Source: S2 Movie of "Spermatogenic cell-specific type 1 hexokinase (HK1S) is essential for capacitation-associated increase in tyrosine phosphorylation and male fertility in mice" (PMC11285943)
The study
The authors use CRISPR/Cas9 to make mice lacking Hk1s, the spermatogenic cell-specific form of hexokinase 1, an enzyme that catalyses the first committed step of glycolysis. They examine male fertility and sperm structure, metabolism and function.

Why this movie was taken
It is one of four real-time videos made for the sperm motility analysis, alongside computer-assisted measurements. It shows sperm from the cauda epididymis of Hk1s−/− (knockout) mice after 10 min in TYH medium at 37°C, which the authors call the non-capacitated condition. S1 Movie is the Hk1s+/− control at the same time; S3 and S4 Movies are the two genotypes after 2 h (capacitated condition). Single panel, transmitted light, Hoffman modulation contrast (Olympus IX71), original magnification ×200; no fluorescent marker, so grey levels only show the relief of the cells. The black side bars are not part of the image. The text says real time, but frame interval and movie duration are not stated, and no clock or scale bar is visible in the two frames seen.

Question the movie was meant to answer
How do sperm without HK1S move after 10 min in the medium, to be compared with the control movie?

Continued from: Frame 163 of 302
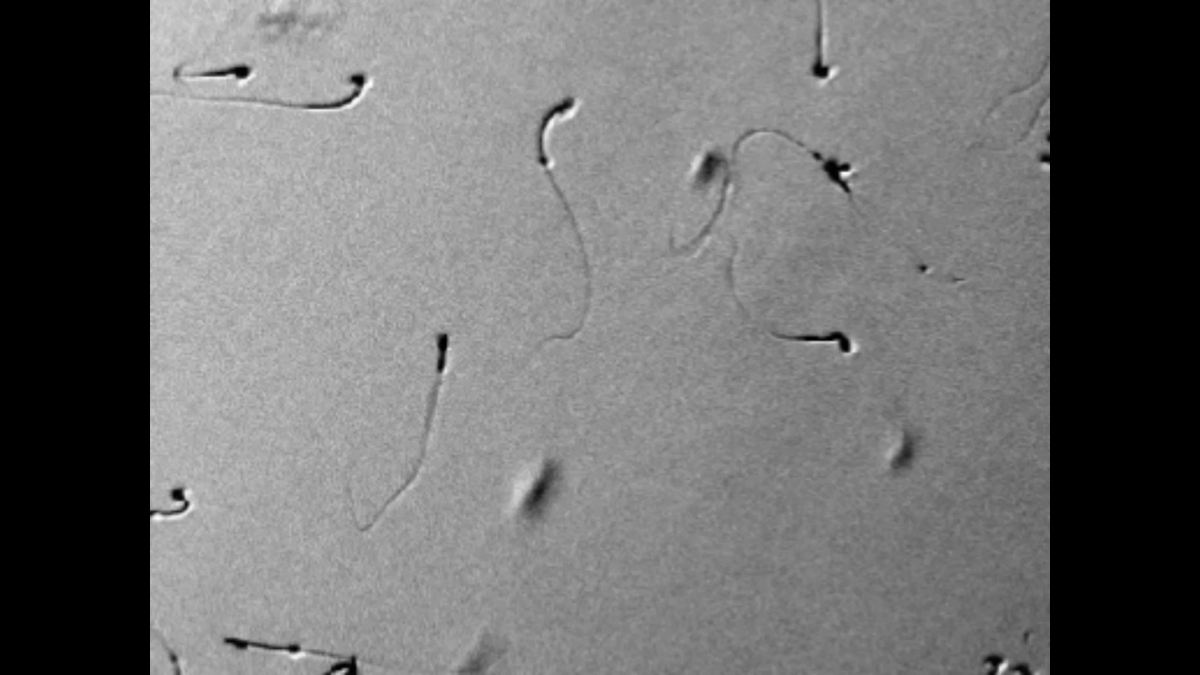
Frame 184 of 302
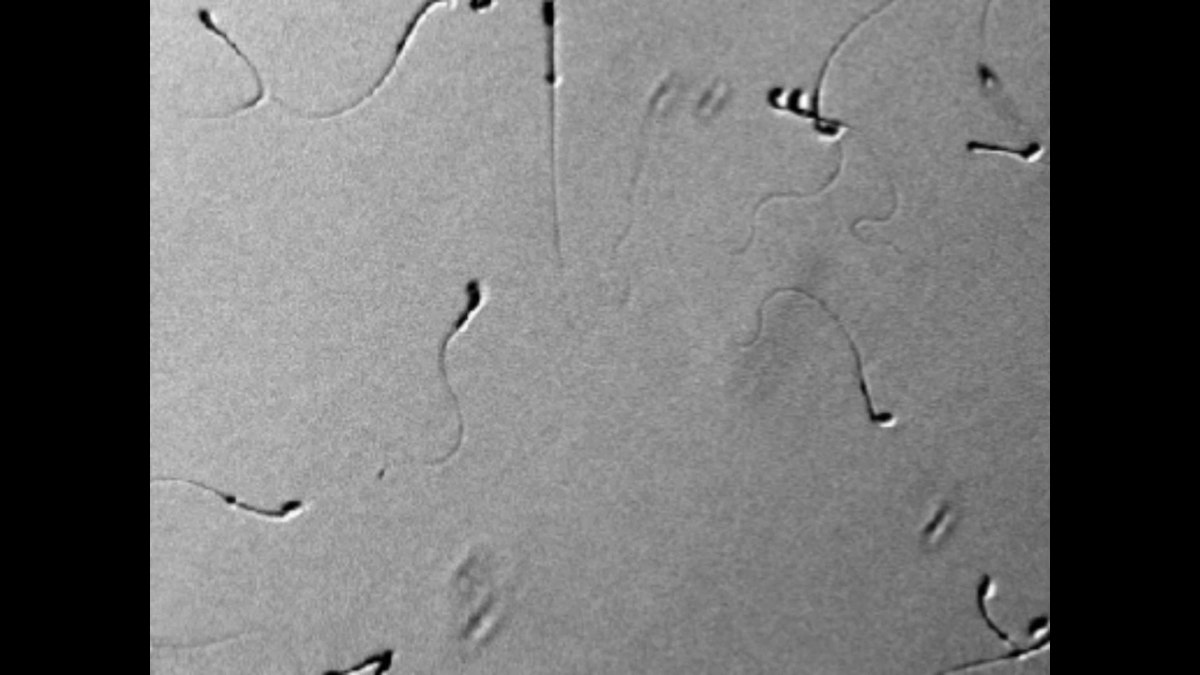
The HK1S-deficient sperm beside the small cell keeps its head against it through several postures: the two heads shift upward together while two tails bend separately behind them. Mouse sperm in vitro can tether loosely in pairs or trios [PMC4354980], but two cells crossing at different depths would look much the same. The sperm that entered from above swims head-on into the pair, leaving three crowded heads with one tail trailing up and two down. If the cells do touch, opposed tails would partly cancel each other's thrust, so this group's slow progress is no measure of its energy supply.

Free cells keep swimming. The upper central sperm reaches the top edge, about a third of its length ahead. The long sperm below it advances by about a fifth as its sharp distal bend gives way to an S, so that region is not permanently kinked. The newcomer at left swims further in head-first, whereas the shorter upper-left cell mainly turns, ending up-left with its tail sharply bent.

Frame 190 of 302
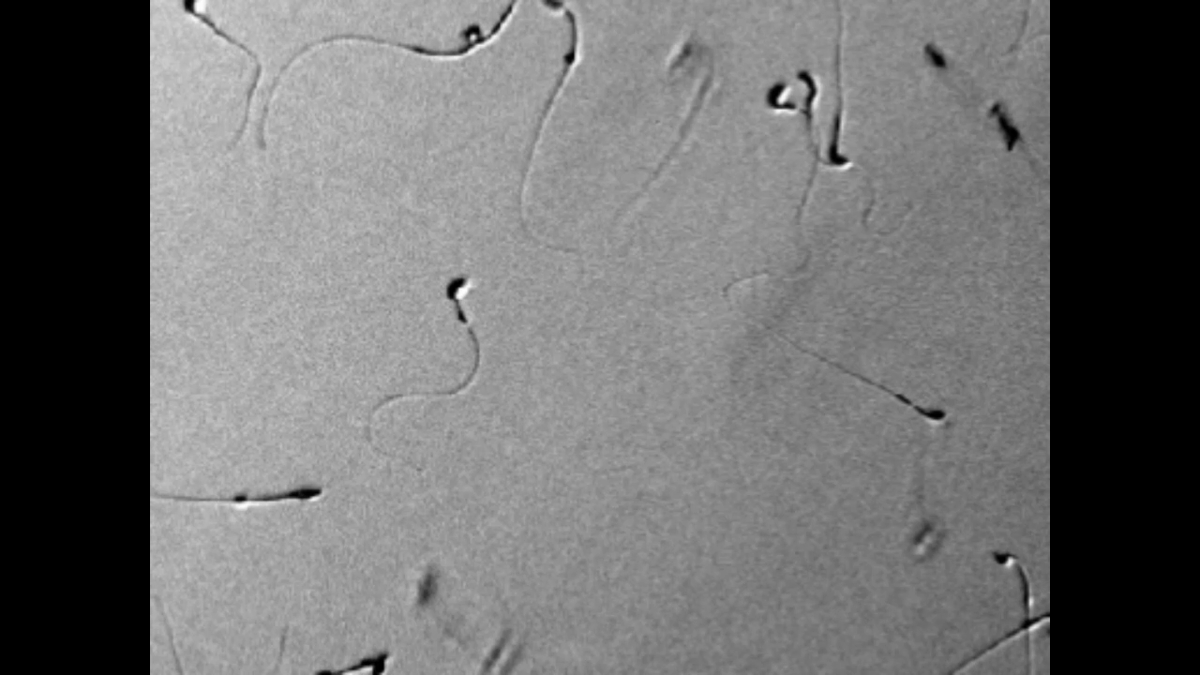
The HK1S-deficient sperm are still generating bends, and the third cell of the crowded group is swimming past rather than sticking. Its head moves beyond the other two and its tail straightens behind it, so it was probably only crossing them. Those two heads stay close but change the angle between them, so any contact is loose, and overlap remains possible.

Among free cells, the long sperm reverses its S-shaped bends along most of the tail while its head swings sideways with almost no gain, as expected of recoil within a beat. The right-hand sperm nearly straightens its arched tail as its head moves forward by about a fifth of its length, partly by turning. The left newcomer also straightens and advances a little, and the upper-left cell's sharp bend opens, so it was not a fixed kink.

The rigid V remains unchanged. Only one new posture is available here, so these gains do not measure swimming speed.

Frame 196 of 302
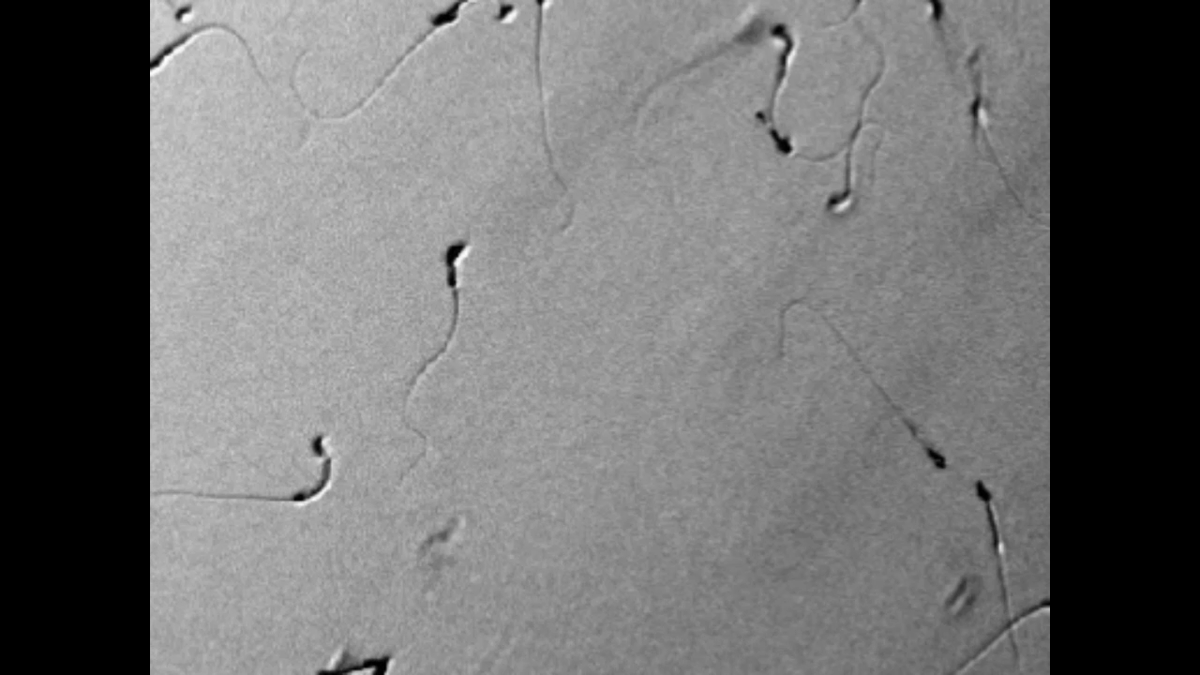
The HK1S-deficient flagella are still reversing bends and gaining ground, and the front end can fold while the rest of the cell advances. The left newcomer goes from straight to arched, its head pointing down, then bends the opposite way so the head points up. The head hardly advances, yet the dark spot behind it does, so head position alone understates progress here. The lower-right sperm straightens and advances head-first by about a third of its length. The right-hand one hooks behind the head, straightens, and gains less, a deep bend now lying near its tail tip.

The crowded pair comes apart: the two heads first diverge while the cells still cross along their midpieces, then lie well separated, so they were only loosely stuck or merely overlapping. The third cell continues past them. The rigid V remains unchanged, unlike its active neighbours. With just two new postures, beat rate and vigour remain unmeasured.

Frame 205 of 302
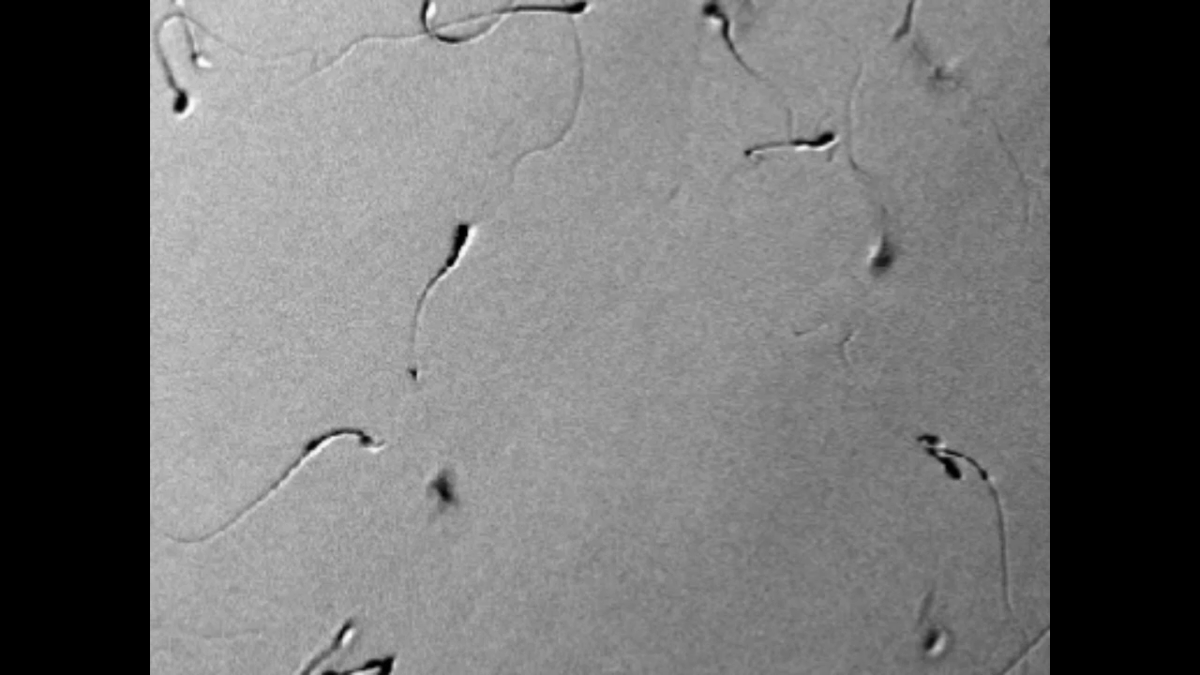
The HK1S-deficient flagella keep reversing their bends as the cells move forward. The left newcomer shows it well: its head, curled upward, straightens and then bends downward, while a curve of the original sense lies toward the tail tip. This would fit an old bend travelling tipward as dynein activity switched sides behind it, but with two new postures a missed beat cannot be excluded.

The third cell of the crowded group swims on by roughly a quarter of its length, while the other two turn and their heads move further apart, supporting temporary overlap over lasting attachment. At lower right, two sperm approach head-on and their heads overlap; whether they touch, stick or simply cross at different depths is unclear.

The central upward-pointing sperm advances only slightly. Its tail seems to end early in a dark dot, probably where it tilts out of focus, so its flagellum is bending or rolling in depth. The rigid V stays unchanged as another sperm appears beside it. Only two new postures are available, so vigour still cannot be judged.

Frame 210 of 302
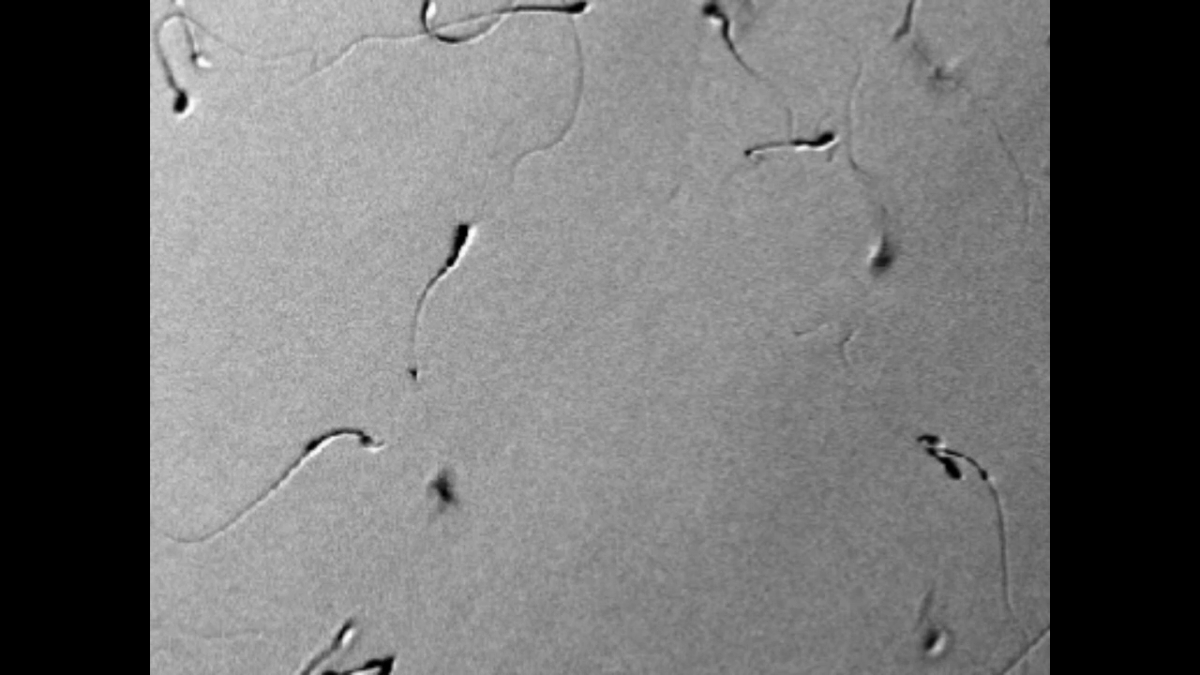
These HK1S-deficient sperm show no new posture here: every head, bend and tail stays as it was, including in cells that had been beating vigorously just before. Free-swimming sperm would not all stop at once in unrelated beat phases, and even passive cells would be expected to drift a little. This is a repeated image, so it says nothing about flagellar arrest or a fall in ATP.

The open questions therefore stand. The two sperm whose heads overlap at lower right cannot yet be called stuck together, and the central upward-pointing cell's tail still seems to end at its dark dot, with tilt out of focus remaining the likely reason. Even the rigid V's stillness adds no evidence of immotility in this interval.

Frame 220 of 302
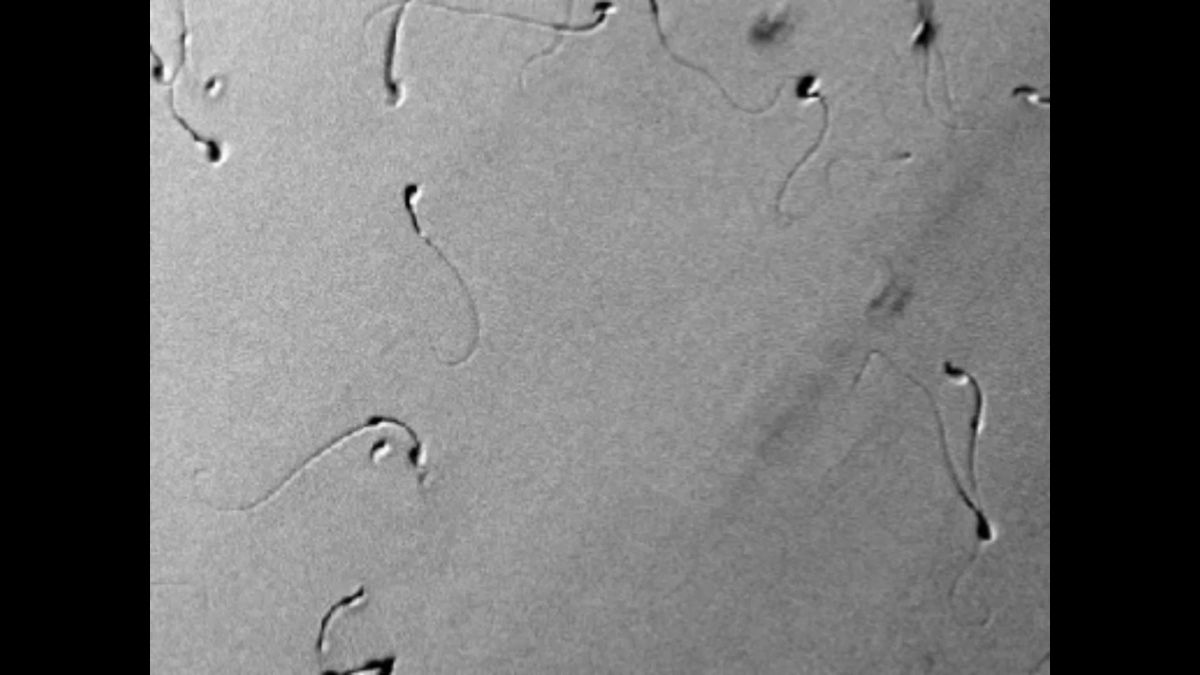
These HK1S-deficient flagella are still bending from midpiece to tip, and some of that bending is in depth. The central upward-pointing sperm shows a full S-shaped tail, shortens again to a profile ending in dark dots, then reappears with one long curve of opposite sense. Its tail is therefore intact, and the dark dot was part of it tilting through focus, as suspected. Between the two shortened profiles the head gains only about a tenth of a cell length, so deep bends bring modest progress here.

The left newcomer straightens, hooks upward and returns to a downward arch roughly a fifth of its length further ahead.

At lower right, the two head-on sperm have passed each other: their heads lie far apart, though one still overlaps the other's tail. Crossing now fits better than head-to-head sticking. The cell beside the rigid V goes end-on, then arches, while the V stays unchanged. With only three new postures, vigour remains unmeasured.

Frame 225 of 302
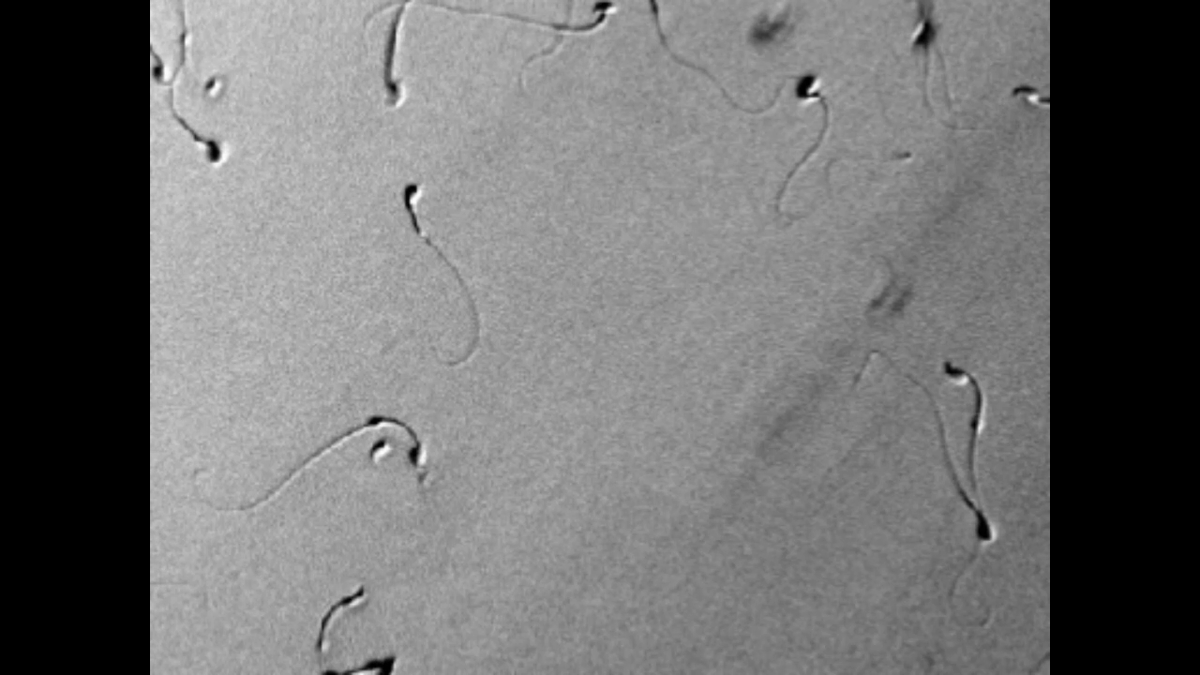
The HK1S-deficient sperm show no new posture in this interval: the left newcomer's downward arch, the central sperm's long tail curve and the overlapping pair at lower right are all exactly as they were. Cells that had just been reversing their bends would not all stop together at unrelated beat phases, without even drifting, so this is another repeated image and says nothing about dynein arrest or ATP supply.

It leaves open whether the two sperm at lower right, one head still over the other's tail, will swim clear of each other, as simple crossing predicts. The rigid V and the arched cell beside it cannot be compared here either, since active and immotile cells look equally still.

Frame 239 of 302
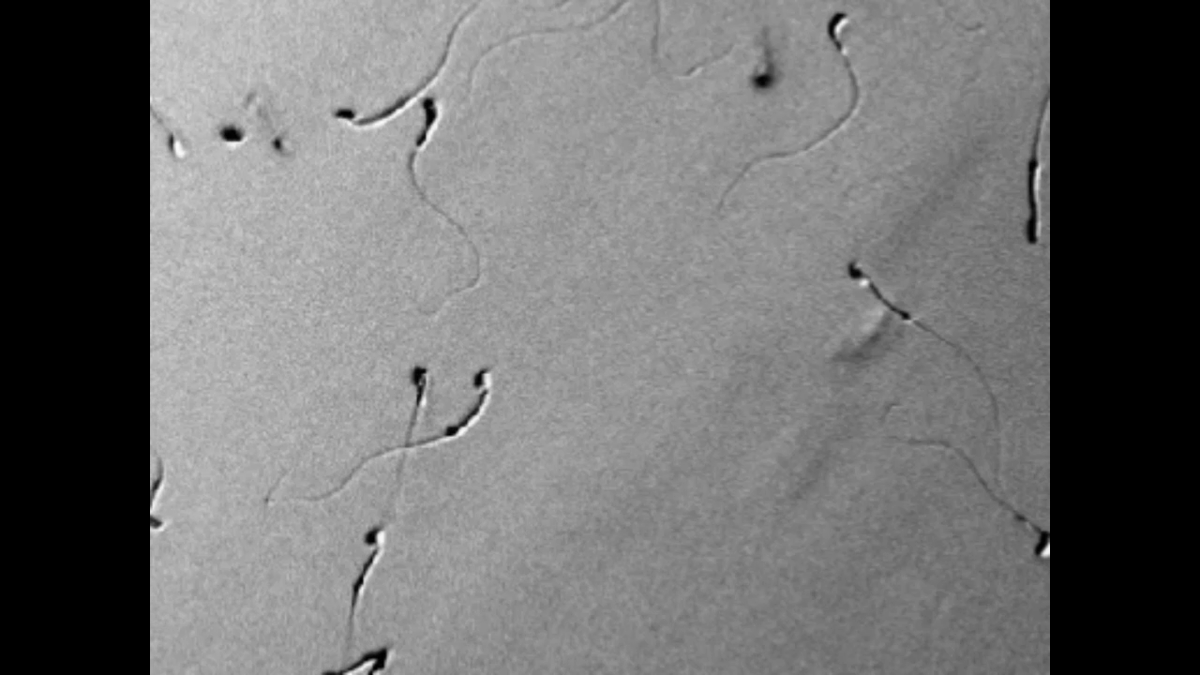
The HK1S-deficient flagella sustain alternating bends and convert them into steady progress. The central upward-pointing sperm curves its tail one way, then the other, several times, and its head moves forward by about a third of its length. Bends remain deep in the distal principal piece, so ATP probably still reaches dynein far from the midpiece, although drag may help shape the tip.

The two lower-right sperm have swum clear of each other in opposite directions, the upper one by about half its length. That settles the open question: they crossed without sticking.

The left newcomer hooks up, straightens, arches down and hooks up again while advancing. A cell that was nearly end-on beneath its tail stretches out into profile and crosses it, probably turning in depth. A sperm near the top shortens, then shows its full tail as it swims upward, probably also by rolling or tilting.

The arched cell beside the rigid V straightens and moves away, while the V keeps its shape, supporting a fixed defect confined to that cell.

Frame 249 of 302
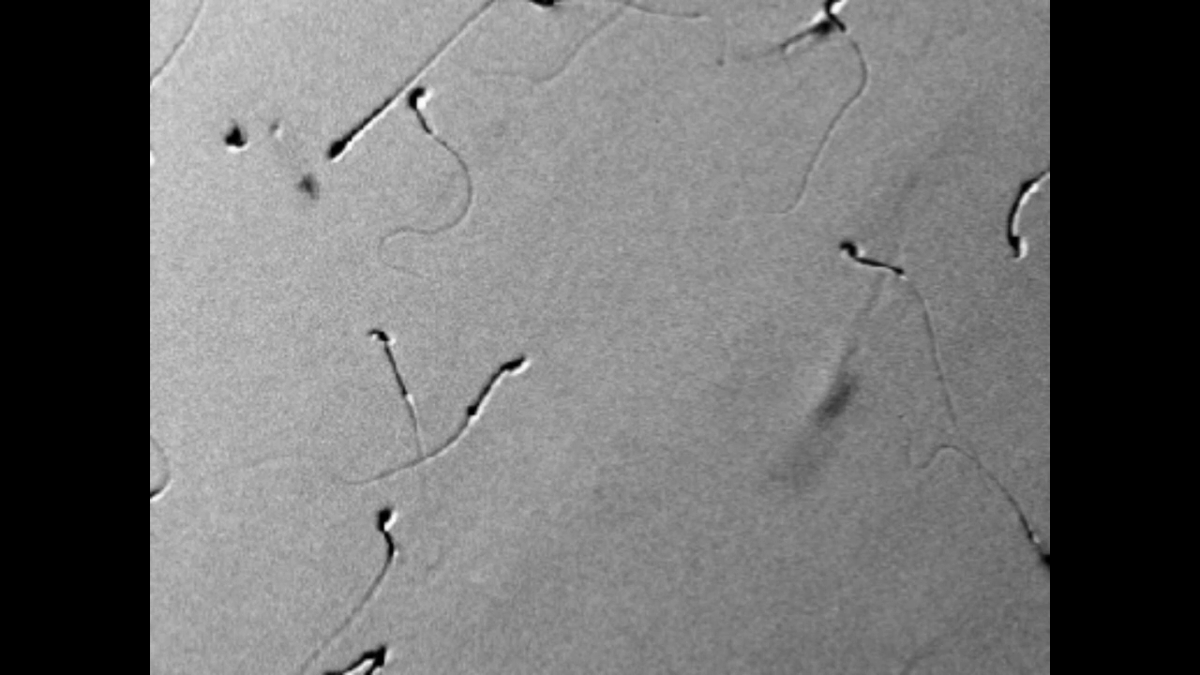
The HK1S-deficient flagella are still switching bend direction and moving ahead, though only one new posture is available. In the central upward-pointing sperm, the bend just behind the midpiece is replaced by a deep one of opposite sense, while a curve of the original sense appears near the tip. This fits tipward bend travel, although a missed beat cannot be excluded. Its head gains little.

In the right-hand sperm, the dark spot moves forward about twice as far as the head because the midpiece swings sideways. The spot lies about a quarter of the way along the cell, so it is probably the midpiece-principal piece junction, perhaps with a cytoplasmic droplet, and is a steadier progress marker than the recoiling head. The left newcomer straightens its arch, its spot advancing about a tenth of a cell length, while the sperm it crossed heads away.

The cell beside the rigid V arches again; the V keeps its shape. None of this measures vigour.

